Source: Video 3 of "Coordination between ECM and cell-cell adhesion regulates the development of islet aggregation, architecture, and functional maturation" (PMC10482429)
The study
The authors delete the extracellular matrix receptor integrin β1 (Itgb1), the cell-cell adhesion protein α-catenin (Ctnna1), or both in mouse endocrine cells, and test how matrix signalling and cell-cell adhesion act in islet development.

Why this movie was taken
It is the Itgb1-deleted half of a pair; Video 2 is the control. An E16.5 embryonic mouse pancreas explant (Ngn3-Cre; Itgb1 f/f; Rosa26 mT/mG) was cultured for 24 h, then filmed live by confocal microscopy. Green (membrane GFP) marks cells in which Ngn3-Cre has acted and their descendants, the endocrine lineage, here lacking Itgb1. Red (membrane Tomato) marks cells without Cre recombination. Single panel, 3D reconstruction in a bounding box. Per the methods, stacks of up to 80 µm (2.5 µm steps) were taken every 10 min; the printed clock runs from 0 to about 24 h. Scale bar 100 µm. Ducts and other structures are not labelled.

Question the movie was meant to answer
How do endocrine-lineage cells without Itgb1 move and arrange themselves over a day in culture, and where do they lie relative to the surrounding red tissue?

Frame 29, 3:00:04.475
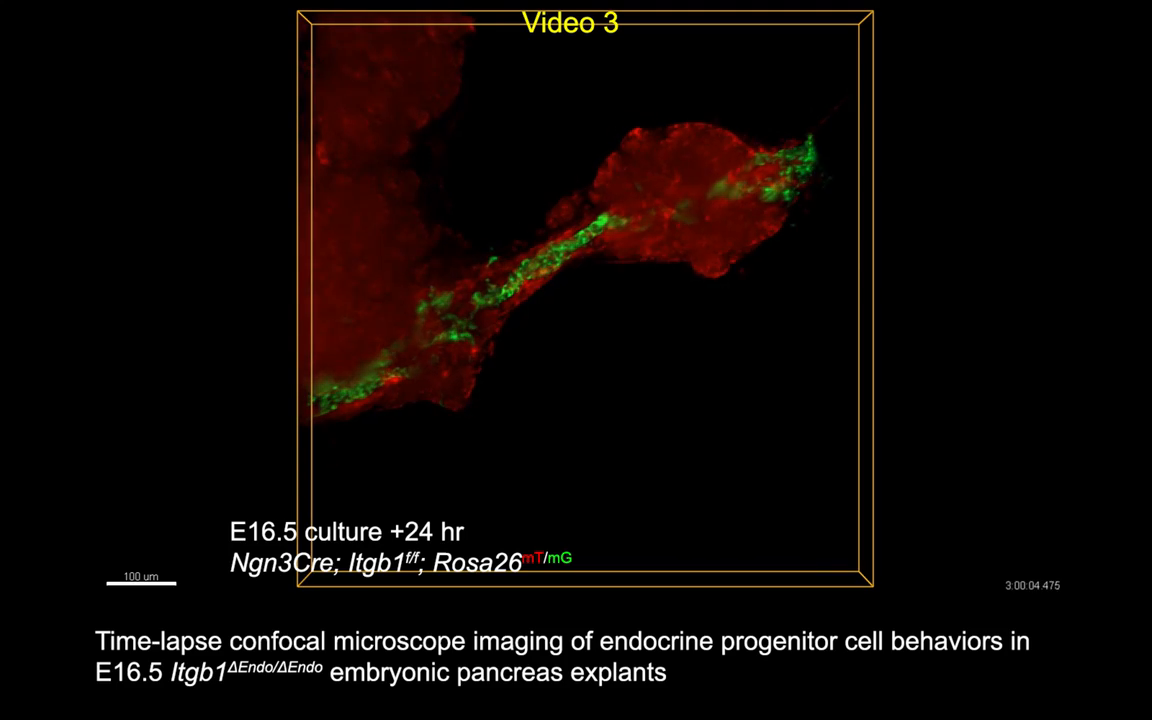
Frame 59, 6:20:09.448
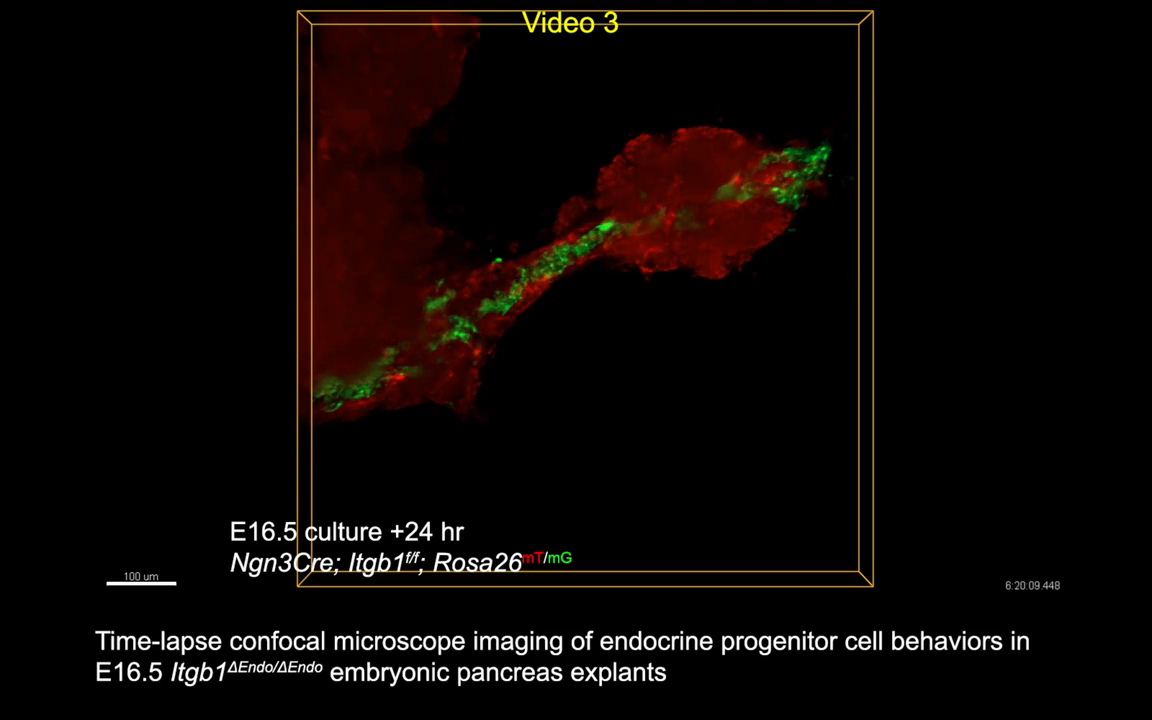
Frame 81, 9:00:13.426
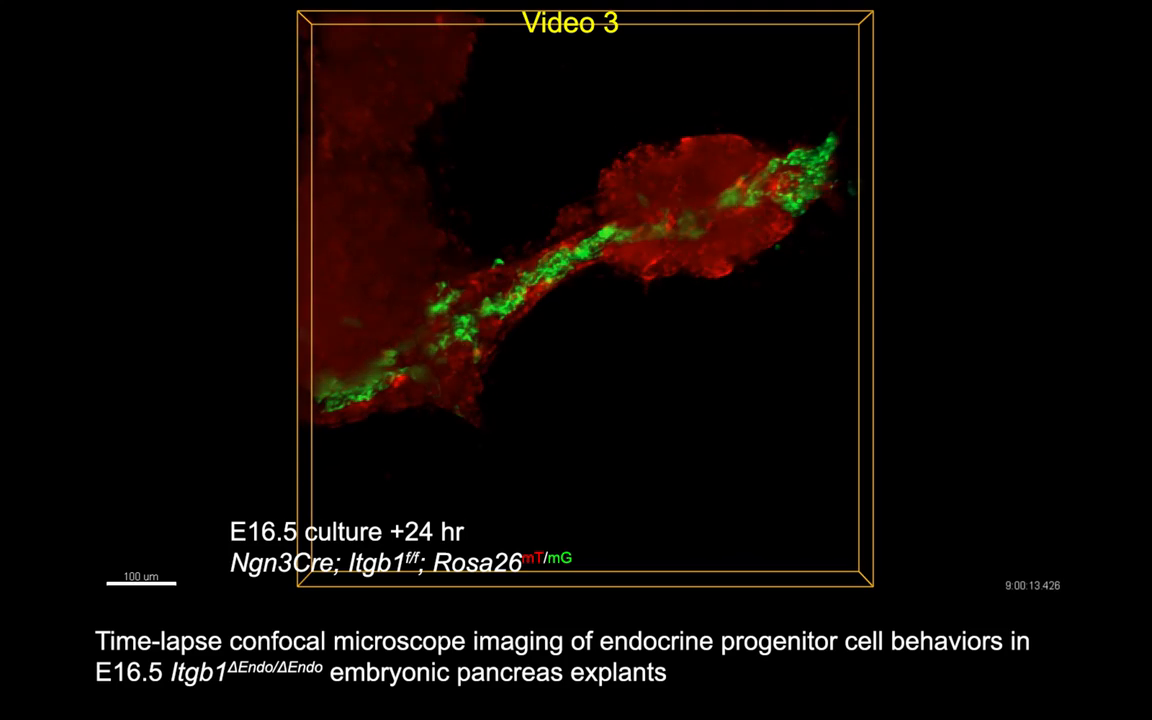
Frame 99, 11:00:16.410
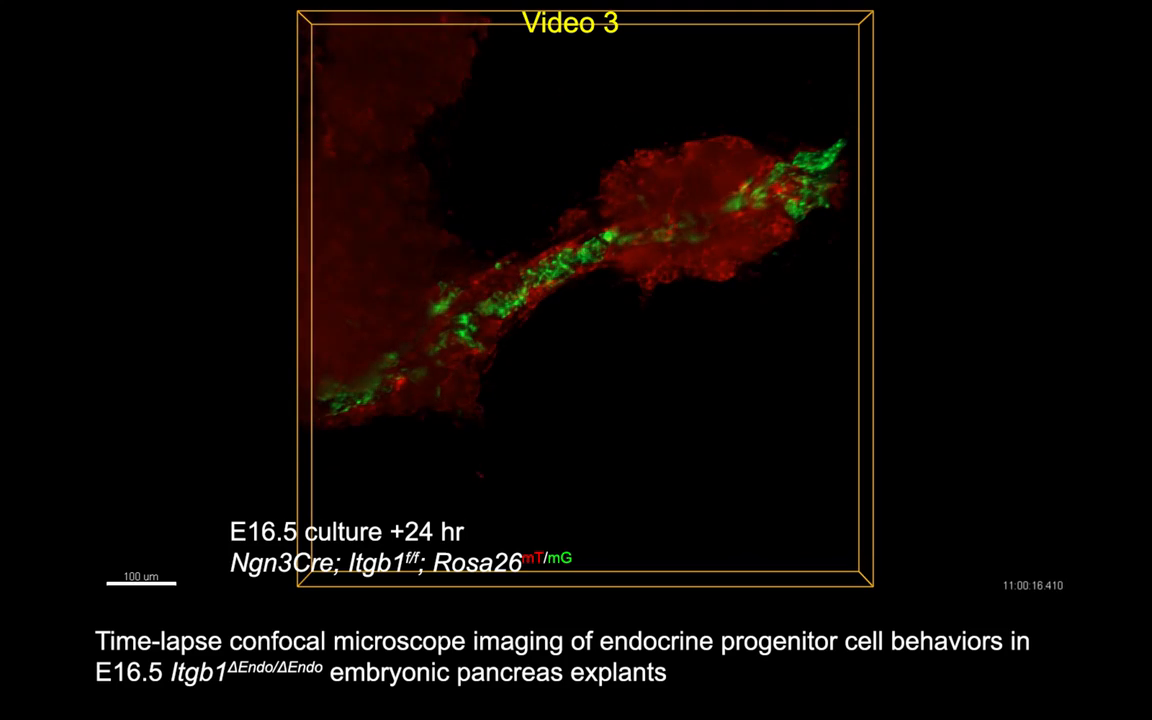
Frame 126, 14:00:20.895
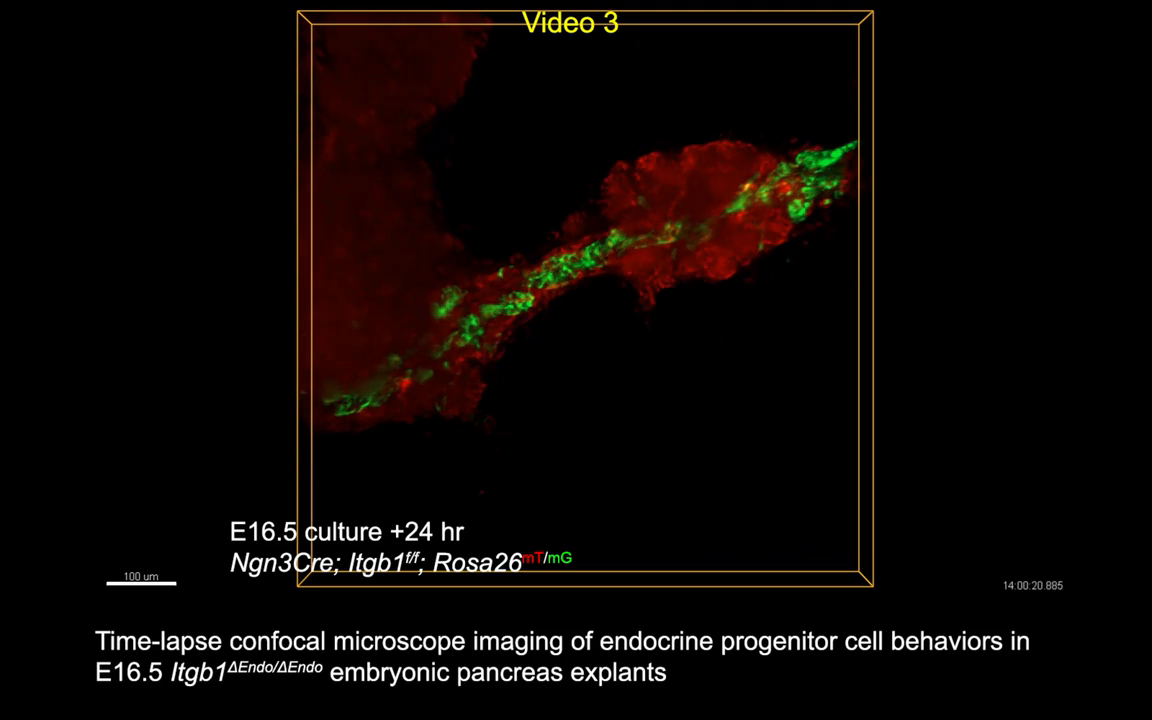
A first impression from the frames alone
The tip cluster advances beyond the lobe as a pointed mass of elongated cells although β1 integrin is deleted. Seen: a point forms by about 9 h, lengthens, and reaches the edge of the imaged volume by about 13 h. Later the cluster fills in, and the projection contains long, aligned GFP-positive profiles, unlike the rounded bridge clusters. Earlier notes estimate about 60 µm of advance, part of it shared with neighbouring tissue. Inference: collective movement using other receptors (αv or β4 integrins, cadherins), sorting to the tissue surface, extrusion by lobe contraction, or escape from deletion in some cells could each do this. Known: β1 integrins are major receptors for laminin and collagen, so directed advance without them would be unexpected if it is active.

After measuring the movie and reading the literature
Tip islet cells advance together with neighbouring tissue
In the one mutant explant filmed, hormone-lineage cells without a main matrix receptor form a pointed mass that extends 60 µm or more beyond the lobe, but nearby unmarked cells move almost as far and a thin unmarked strand lies ahead from the start, so the film cannot tell whether the cells crawl or are pulled.

What cannot be tested comes first. The movie has no β1 stain, no single-cell 3D tracks and no perturbation, so cause and mechanism stay open, and everything below rests on one tip cluster in the only mutant movie.

The first reader's picture is correct. At the far end of the lobe a green endocrine-lineage cluster becomes a point by about 9 h and reaches the edge of the imaged volume at 12-14 h. Its front advances about 47 µm by 10 h and about 67 µm by 14 h, then leaves view. Green area at the tip triples and its texture becomes more aligned (0.34 to 0.50), while the bridge loses alignment.

If mutant cells crawled out alone they should clearly outrun their neighbours. Tracked forward over 11 h, 90 green points and their 31 matched red points moved 27 and 26 px; tracked backward, 190 green and 41 red points moved 28 and 25 px. Movement grows from lobe body to tip, as in stretched tissue. Several results point the other way: green leads in all four backward bins, green at x 760-790 moved 31 px against 22 px for red, the dense red lobe edge advances only about 10 px, and red texture at the tip does not align. The flow method also smooths neighbouring motion and was validated only for uniform shifts. Largely shared movement is favoured, not proved.

A faint red strand runs outward beyond the tip from frame 1. It appears to join the cluster by about 3 h, and a red fragment stays just ahead of the point at 7-10 h. Contact in depth and identity (nerve, vessel, stroma) are unknown. Red outgrowth with little or no green also occurs on the lower side of this lobe and on the control lobe. The control tip is drawn inward without a green point; with one explant per genotype this cannot be assigned to β1 loss.

The paper reports early clustering near ducts, and its only live-imaging figure crops to the bridge. It names other integrins as possible compensation in islets, not this event. Related work has β cells moving towards autonomic nerves in culture and α6β4 integrin remodelled as cells leave the duct.

Verdict: a real event not reported in the passages and figures checked; shared stretching or outgrowth is favoured (about 0.55), active β1-independent advance possible (about 0.25). Next: β1 stain of the projecting cells, stains for the strand, and cutting it during imaging.

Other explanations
1. Active collective movement of the green cells without β1, along the strand or dragging red neighbours (about 0.27). For: small green lead, lagging dense red edge, rising green alignment. Against: nearby red moves nearly as far; a red strand is ahead.
2. Escape from Itgb1 deletion, or residual protein, in leading cells (about 0.06). mGFP reports the Rosa26 locus, not Itgb1; deletion is shown in Fig. 1C at 6 weeks. Untested.
3. Extrusion by lobe contraction (about 0.08). Against: thresholded lobe red area nearly unchanged (22528 -> 21923 px). For: the lobe appears narrower late (by eye).
4. Drift, rotation or display artefact (about 0.04). Against: the lobe body at x 620-680 moves 6 px in x by 14 h, the tip 34-36 px. The apparent stop after 14 h is an artefact of the imaged volume.

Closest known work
Nearest opened: PMC10482429, the source: same movie; early clustering and duct retention, not tip advance. What is left as new: one unreported example of a tip cluster lengthening outward in a mutant explant, with a strand ahead of it.
PMC9352765, Syt13 (passages read): endocrine cells leave the duct with a front domain and remodel α6β4 integrin; no Itgb1 loss and no lobe-tip advance in the passages read.
PMC10112931, MafB (passages read): β-cell migration towards autonomic nerves in co-culture, citing Borden 2013; relevant if the strand is a nerve; no integrin deletion.
PMC7546031 (passages read): reviews explant movement and the peninsula model; zebrafish islet cells protrude but stay near the duct.
PMC11269303, miR-7 (opened): the only passage returned was from its reference list; no comparison possible beyond its abstract (delamination defect).
PMC6705176 and PMC5675443: tried, not in the open collection.
PMC5818004 and PMC2628879: search openings only.

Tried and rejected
Axis red front including the box: contaminated by the box line, debris and strand. Lower-protrusion length by connected component: merged with other tissue, not used. First paired tracking returned nothing and was rerun on a smaller crop. Prediction that red would align like green if both are stretched: not met (0.46 -> 0.40, only 111 red px at 0 h). Control lobe green alignment 0.33 -> 0.37, peak 0.45, so tip alignment is not clearly mutant-specific. Searches on β1-independent migration, αv integrins in fetal pancreas and explant outgrowth gave no matching result.

